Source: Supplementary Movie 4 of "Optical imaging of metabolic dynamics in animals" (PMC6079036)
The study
The authors give cells and animals heavy water (D2O). Deuterium built by enzymes into newly made molecules forms carbon-deuterium (C-D) bonds, which they image without dyes by stimulated Raman scattering (SRS) microscopy.

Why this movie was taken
It is a live-imaging test in a whole animal. A living fourth-stage C. elegans larva had grown for 4 h on plates containing 20% D2O. For live imaging, worms were moved directly from D2O plates to a 4% agarose pad, in medium with 0.1 µm polystyrene beads to reduce movement. There is one panel and one channel, shown in green: the SRS signal at 2135 cm-1, the C-D frequency used for deuterium-labelled lipids (labelled proteins can contribute some overlapping signal). Brighter means more signal. There are no fluorescent markers. The file has 15 frames; the frame interval is not stated, and no clock or scale bar is visible in the frames inspected.

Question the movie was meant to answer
Can the C-D signal be recorded in a live larva, how is it distributed in the body, and what does the animal do during the recording?

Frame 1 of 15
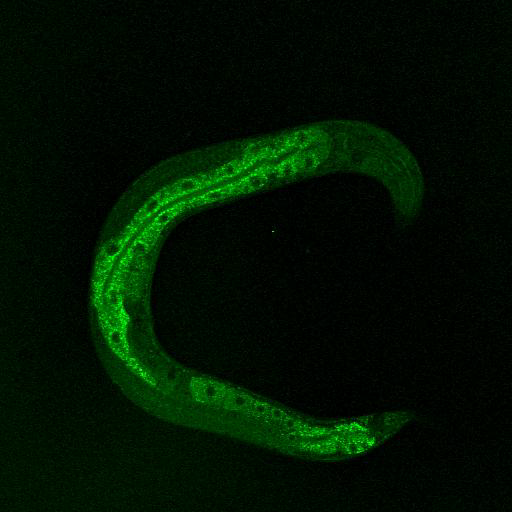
The animal is a living fourth-stage larva whose intestine, a tube of large epithelial cells, absorbs bacterial food and serves as its main fat store. Intestinal cells build fatty acids from acetyl units, using hydrogen from NADPH and water. After 4 h on D2O, some of that hydrogen is deuterium, so the C-D signal marks molecules made during that window, mostly lipid with some protein. Old, unlabelled fat is not reported.

The gut carries the strongest label: a granular band, probably lipid droplets and membranes around dark nuclei and a dark lumen, runs back from the pharynx, narrows out of plane behind mid-body and reappears near the tail. Between those parts lies something else: smooth cells in a row, their nuclei shrinking tailward. They are most likely growing oocytes in the rear gonad arm, since oocytes line up in the arm's proximal part while immature germ cells fill its distal part (PMC5148669). The smooth, weaker strips along the outer side are then probably the reflexed distal arms.

The pharynx and body wall are weakest. In an off-resonance recording of what looks like the same animal, about half of the head signal remains if display scales match, so much of that haze is not label.

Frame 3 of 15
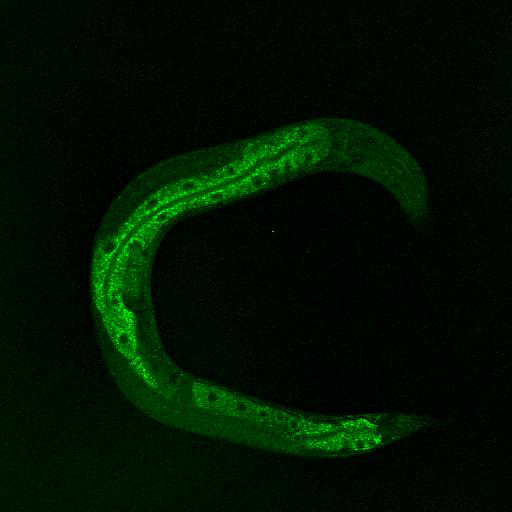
The larva is alive and moving: its body-wall muscles are bending both ends while the mid-body stays nearly fixed. The head swings outward from its curl, then comes partway back, and the tail straightens and reaches backward. A worm on its side bends by shortening muscle along one edge while the opposite edge relaxes, so the head's reversal suggests active neuromuscular control rather than drift. Friction from the agarose and beads probably holds the trunk and prevents crawling.

The intestine is carried along passively. The rear patch shifts tailward, and the mid-body gut changes outline, with a narrower waist behind one large nucleus, as neighbouring tissue presses on it or a different depth comes into focus. A thin dark slit now shows on the inner side of the mid-body, next to the presumed gonad; it is possibly the developing vulva, which would make that side ventral.

The C-D pattern stays strongest in the gut, with no clear sign of new synthesis or loss over this interval.

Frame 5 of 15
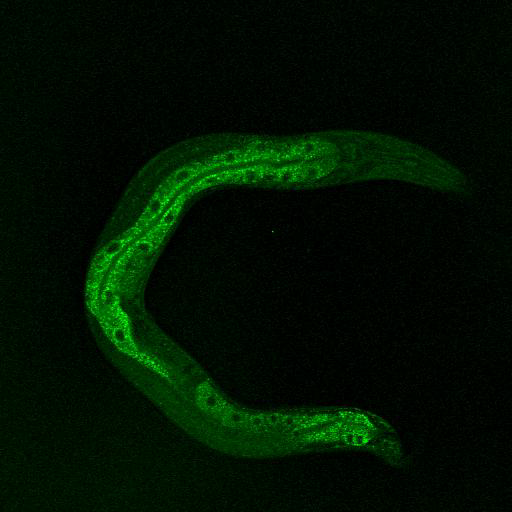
The larva's body-wall muscles now bend the trunk as well as the ends, so the mid-body is less firmly held than my last note suggested. The head uncurls first while the tail tip turns toward the opposite (probably dorsal) side. Then the trunk takes up three sharp ventral bends about a fifth of a body length apart: one in the front gut, one beside the presumed vulva and one at the file of presumed oocytes, with straighter stretches between them. The front two lie about 8–10% of body length headward of the shallower bends they appear to replace, which could be the start of a headward wave, but one step does not establish it. In crawling worms, motor neurons excite muscle on one side while inhibitory neurons relax the other. The animal makes little net progress.

The intestine flexes without losing its organisation: its nuclei keep their order and its lumen stays continuous. The pharynx's lengthwise structure is clearer and the presumed vulval slit has faded, probably because movement rolls or tilts tissue through the focal plane. The same effect could explain small brightness changes in the gut, so they are not evidence of lipid turnover.

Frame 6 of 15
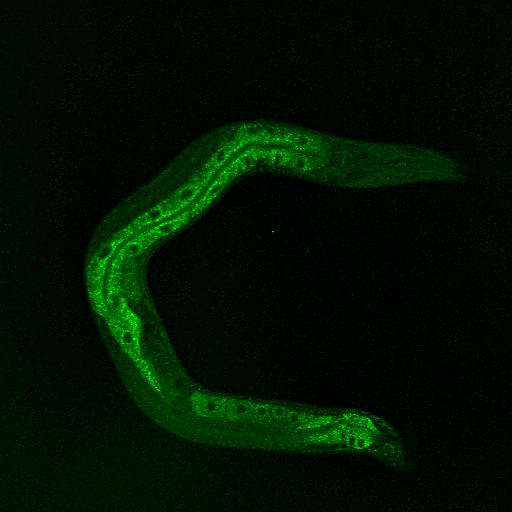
The larva now shows what looks like a travelling body wave, strengthening the case left open in my last note. All three ventral bends have shifted headward by about 6–7% of body length: the front one further into the front gut, the middle one to a more anterior pair of gut nuclei, and the rear one to the front end of the presumed oocyte row. A shallow opposite curve now lies between the front two. Tail-to-head waves drive backward crawling, which in other studies is powered by A-type motor neurons under command interneurons such as AVA (PMC5780044). The head and front gut also slip about 1% of body length tailward, fitting a weak reversal with poor grip. Because the frame interval is unknown, a faster forward wave sampled sparsely could look similar.

The gut lumen follows the curves without a break, and the gut and presumed oocyte nuclei keep their order. Labelled material remains concentrated in the gut, so only the animal's posture has clearly changed.

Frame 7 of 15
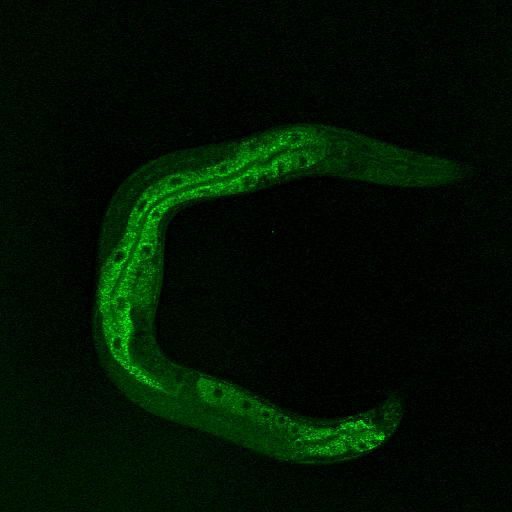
The larva sends another step of its bending wave headward, and the tail starts a new bend, so a tail-to-head wave now has better support. The middle bend has moved forward by about one pair of gut nuclei, the front bend has entered the most anterior gut, near the pharynx, and the rear bend has moved from the end of the presumed oocyte row to the narrow mid-body gut behind the presumed vulva. Each step is again about 6–7% of body length. The tail has flipped from a dorsal hook to a ventral curl, probably as its ventral muscles shorten and the dorsal ones relax. The head tip and front of the gut hardly move, so the animal is making a reversal-like wave but slipping, probably for lack of grip. Sparse sampling of a faster forward wave still cannot be excluded.

The gut cells bend with the wall: the lumen stays traceable around the sharp middle bend and the nuclei keep their order. The C-D label remains gut-centred, with no evident synthesis or loss.

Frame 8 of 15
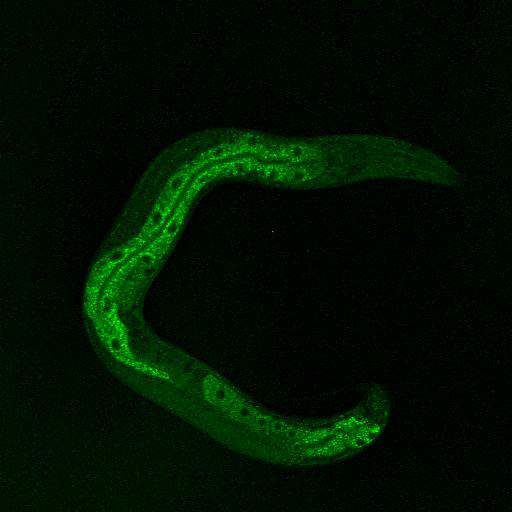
The larva's bending wave runs headward for a third successive frame, so a sustained reversal-like motor pattern is more likely than isolated twitches. Against the gut nuclei, the middle ventral bend has advanced roughly another nuclear pair into the front gut. The rear bend has moved from the narrow mid-body gut to the nucleus ahead of it, and the front one has passed into the pharyngeal region, where the nose now dips ventrally. An opposite, dorsal bend follows at the most anterior gut, close to the pharynx, as expected if dorsal and ventral muscles alternate. The tail curls tighter ventrally, extending the bend it began last frame. Similar-sized steps in the trunk make sparse sampling of a forward wave less likely, though not impossible.

The presumed oocyte nuclei in the rear and the nose shift only slightly, so the muscles are bending the body with little backward travel, probably through slipping.

The lumen bows through the new bends and the nuclei keep their order. The C-D label still moves with the gut rather than redistributing.

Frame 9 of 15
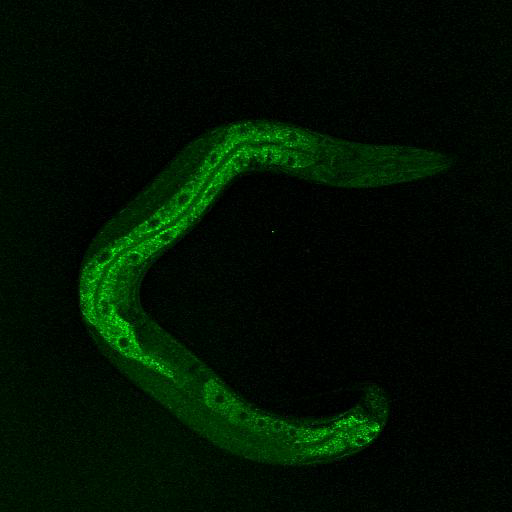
The larva's headward wave continues for a fourth frame, but now mainly in the front half. The foremost gut bend has moved about one nucleus headward. The bend behind it has advanced by less, to between two neighbouring nuclei of the mid-body gut. The dorsal bend has moved into the pharyngeal region, so the nose swings back from its ventral dip. That reversal of curvature fits ventral head muscles relaxing as dorsal ones shorten.

The rear half barely moves: the presumed oocyte row shifts only slightly and the tail keeps its ventral curl. Its muscles are probably holding tension while earlier bends run forward, or the agarose is holding the tail; a pause in the rhythm is also possible. The body still gains little ground, slipping a few thousandths of its length tailward, in the direction a weak reversal would carry it.

The gut stretch between the two bends pivots as a unit, with its lumen open to view and its nuclei in order. The C-D label follows the tissue, with no clear gain or loss.

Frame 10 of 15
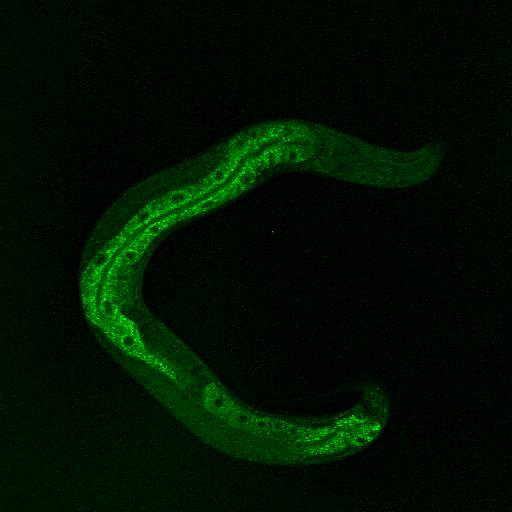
The larva's headward wave runs on for a fifth frame in the front half, while the rear half stays almost still, so no new bend is entering from the tail. The dorsal bend has moved from the pharyngeal region to the nose, which now hooks dorsally. The ventral bend behind it keeps its strength and shifts to the most anterior gut, near the pharynx. The next ventral bend spreads forward along the front gut, and a shallow dorsal curve separates the two. This order fits ventral and dorsal muscles alternating along the body, although head motor neurons could be moving the nose separately.

The unchanged tail curl and nearly still presumed oocyte row make a stalled rhythm or a held tail more likely than a full-body reversal cycle, and the animal still gains little ground.

The front gut lumen shows a small step beside the same gut nuclei as in frame 1, so the step is probably built into the gut, perhaps where cells meet or the gonad arm ends, rather than made by this bend. The lumen stays continuous. The C-D label remains gut-centred.

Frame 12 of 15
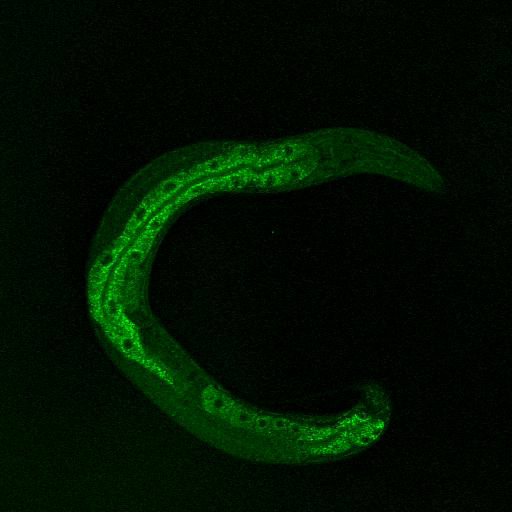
The larva's ventral and dorsal muscles keep passing bends toward the head for two more frames. The dorsal hook at the nose straightens first. The ventral bend behind it then crosses the pharynx-gut junction into the pharyngeal region, so the nose dips ventrally again. The dorsal curve that follows moves up to the anterior gut without clearly deepening. That full swing in phase with the body bends makes independent head-steering a weaker explanation for the nose hook.

The tail stays curled, the presumed oocyte row barely moves, and the pharynx-gut junction gains little ground. The front bends are still running forward from the broad ventral curve without a fresh bend from the tail, fitting a stalled or held rear.

The lumen step lies beside the same front-gut nuclei and looks sharper as the dorsal curve passes over it, as it did in frame 7, so bending probably accentuates a standing feature of the soft gut tube. The lumen remains traceable and the C-D label stays in the gut, with no clear gain or loss.

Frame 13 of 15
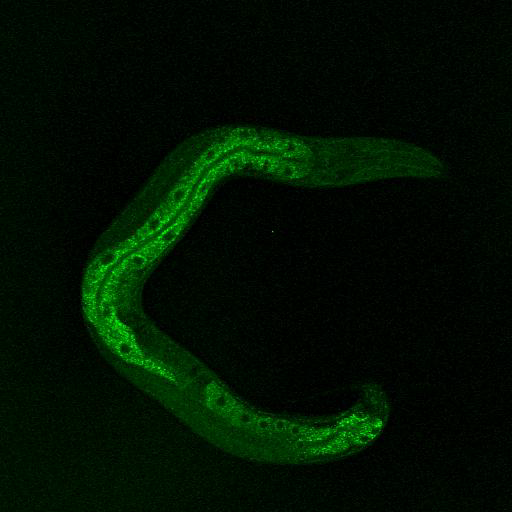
The larva's broad ventral curve has split in two, showing that the mid-body is still shaping bends although the tail remains curled and the presumed oocyte row barely moves. One ventral bend sharpens beside the front-gut nuclei; the other tightens at the mid-body, beside the presumed vulva. A shallow dorsal curve separates them, probably as dorsal muscles shorten and ventral ones relax in that stretch. The preceding dorsal curve has moved from the front gut to around the pharynx-gut junction. The headward wave therefore continues, rather than simply running out as a stalled rear might suggest. In other studies, A-type motor neurons generate local rhythms for reversal, and head and tail can make independent reversal waves when the mid-body A neurons are removed (PMC5780044); local rhythms could explain this, but a mechanically held tail fits too.

The lumen step looks gentler as the ventral bend replaces the dorsal one, supporting reversible bending of the soft tube around a feature that persists. The pharynx-gut junction moves only slightly tailward, and C-D label stays gut-centred.

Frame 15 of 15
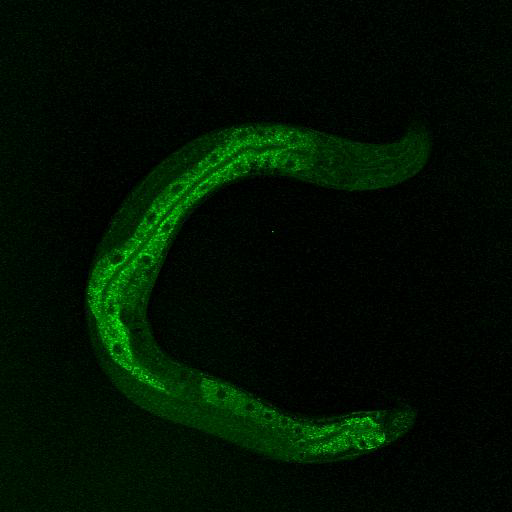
The larva completes one more headward step, then its wave pattern breaks. First the dorsal curve leaves the pharynx-gut junction for the nose, which hooks dorsally again, while both ventral trunk bends advance headward. Then the nose holds that hook, the front-gut ventral bend broadens in place, and the shallow dorsal curve behind it flattens. The strongest mid-body bend now lies farther tailward, just behind the presumed vulva, and the tail uncurls, probably as ventral muscles there relax. The front gut and mid-body also slide headward by slightly under 1% of body length, after slipping tailward one frame earlier. This could mark the end of the reversal or a switch toward forward movement; one step cannot tell. The uncurling tail weakens my idea that the agarose was holding it, so a pause in the motor rhythm fits better.

The gut nuclei and presumed oocytes keep their order. The C-D signal has faded by roughly a tenth since frame 1, but bare agarose beside the worm fades about as much, so this is optical and not lipid loss. The label stays concentrated in the gut of an actively moving larva; the movie shows neuromuscular activity, but no measurable lipid turnover.

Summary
Intestinal cells absorb food and build lipid, so deuterium from body water becomes fixed in newly made molecules; the gut therefore carries most of the C-D label. The band behind the pharynx and the patch near the tail are already strong in frame 1, so labelling mainly preceded the recording. A row of presumed growing oocytes between them is also clearly labelled. With no known frame interval, only frame numbers can time events.

Body-wall muscles bend the ends in frame 3 and the trunk by frame 5. From frame 5 to 14, ventral and dorsal bends travel headward, the front-gut bends by about 5–8% of body length per frame, as in a reversal. The animal gains little ground, but what slip there is runs mostly tailward, which fits a reversal better than sparsely sampled forward crawling. During frames 8–13 the tail stays curled and the rear barely moves, while the front half continues bending. By frame 15 the nose hooks dorsally, the mid-body bend lies farther tailward, the tail uncurls and the front half slides slightly headward. The gut bends with the wall throughout; its nuclei keep their order and its lumen stays traceable where it is in focus.

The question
The movie answers this largely. C-D signal can be recorded in a live larva: frames 1–15 resolve gut, presumed nuclei and lumen despite movement. Label is strongest in the gut, intermediate in the presumed oocytes, and weaker in the distal gonad, pharynx and body wall, although a single plane misses other depths. The paper's off-resonance recording (Supplementary Movie 6) leaves roughly half of the head signal but only about a quarter or less of the gut and oocyte signal, if display scales match, so gut label is well above background and head label is not secure. The animal bends actively in a probable reversal that breaks in frame 15. The movie cannot separate lipid from overlapping protein signal or residual D2O, and no worm without D2O is shown. Signal falls by roughly a tenth, but the bare pad and the off-resonance recording fade too, so no synthesis or loss is measurable.

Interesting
1. Presumed growing oocytes already carry label (frames 1–15): the cell nearest the spermatheca reaches about 80% of the front-gut signal here, against about 60% in the C-H lipid recording (Supplementary Movie 5), after subtracting local background. They may receive new lipid from the gut, since yolk lipoprotein made there is taken up by oocytes (PMC4989181), or make lipid and protein themselves. Confidence is high that this row is not gut, moderate that it is oocytes, low for the source. C-D imaging of rme-2 yolk-receptor mutants, with separate lipid and protein bands, would test it.

2. The front half keeps bending while the tail stays curled (frames 8–13). Local motor rhythms may run semi-independently. Confidence is moderate for the uncoupling, low for the cause. Faster imaging with calcium recording of A-type motor neurons, on surfaces of different grip, would separate neural from mechanical causes.

3. The front-gut lumen has a step at the same tissue position from frame 1 to 15, looking sharper when dorsal curvature passes over it (frames 7, 11 and 12). It may be a fixed junction between gut cells or the edge of the gonad arm, accentuated by bending. Confidence is high that it persists, low for its origin. A gut junction marker in three dimensions, in passively bent paralysed worms, would test it.

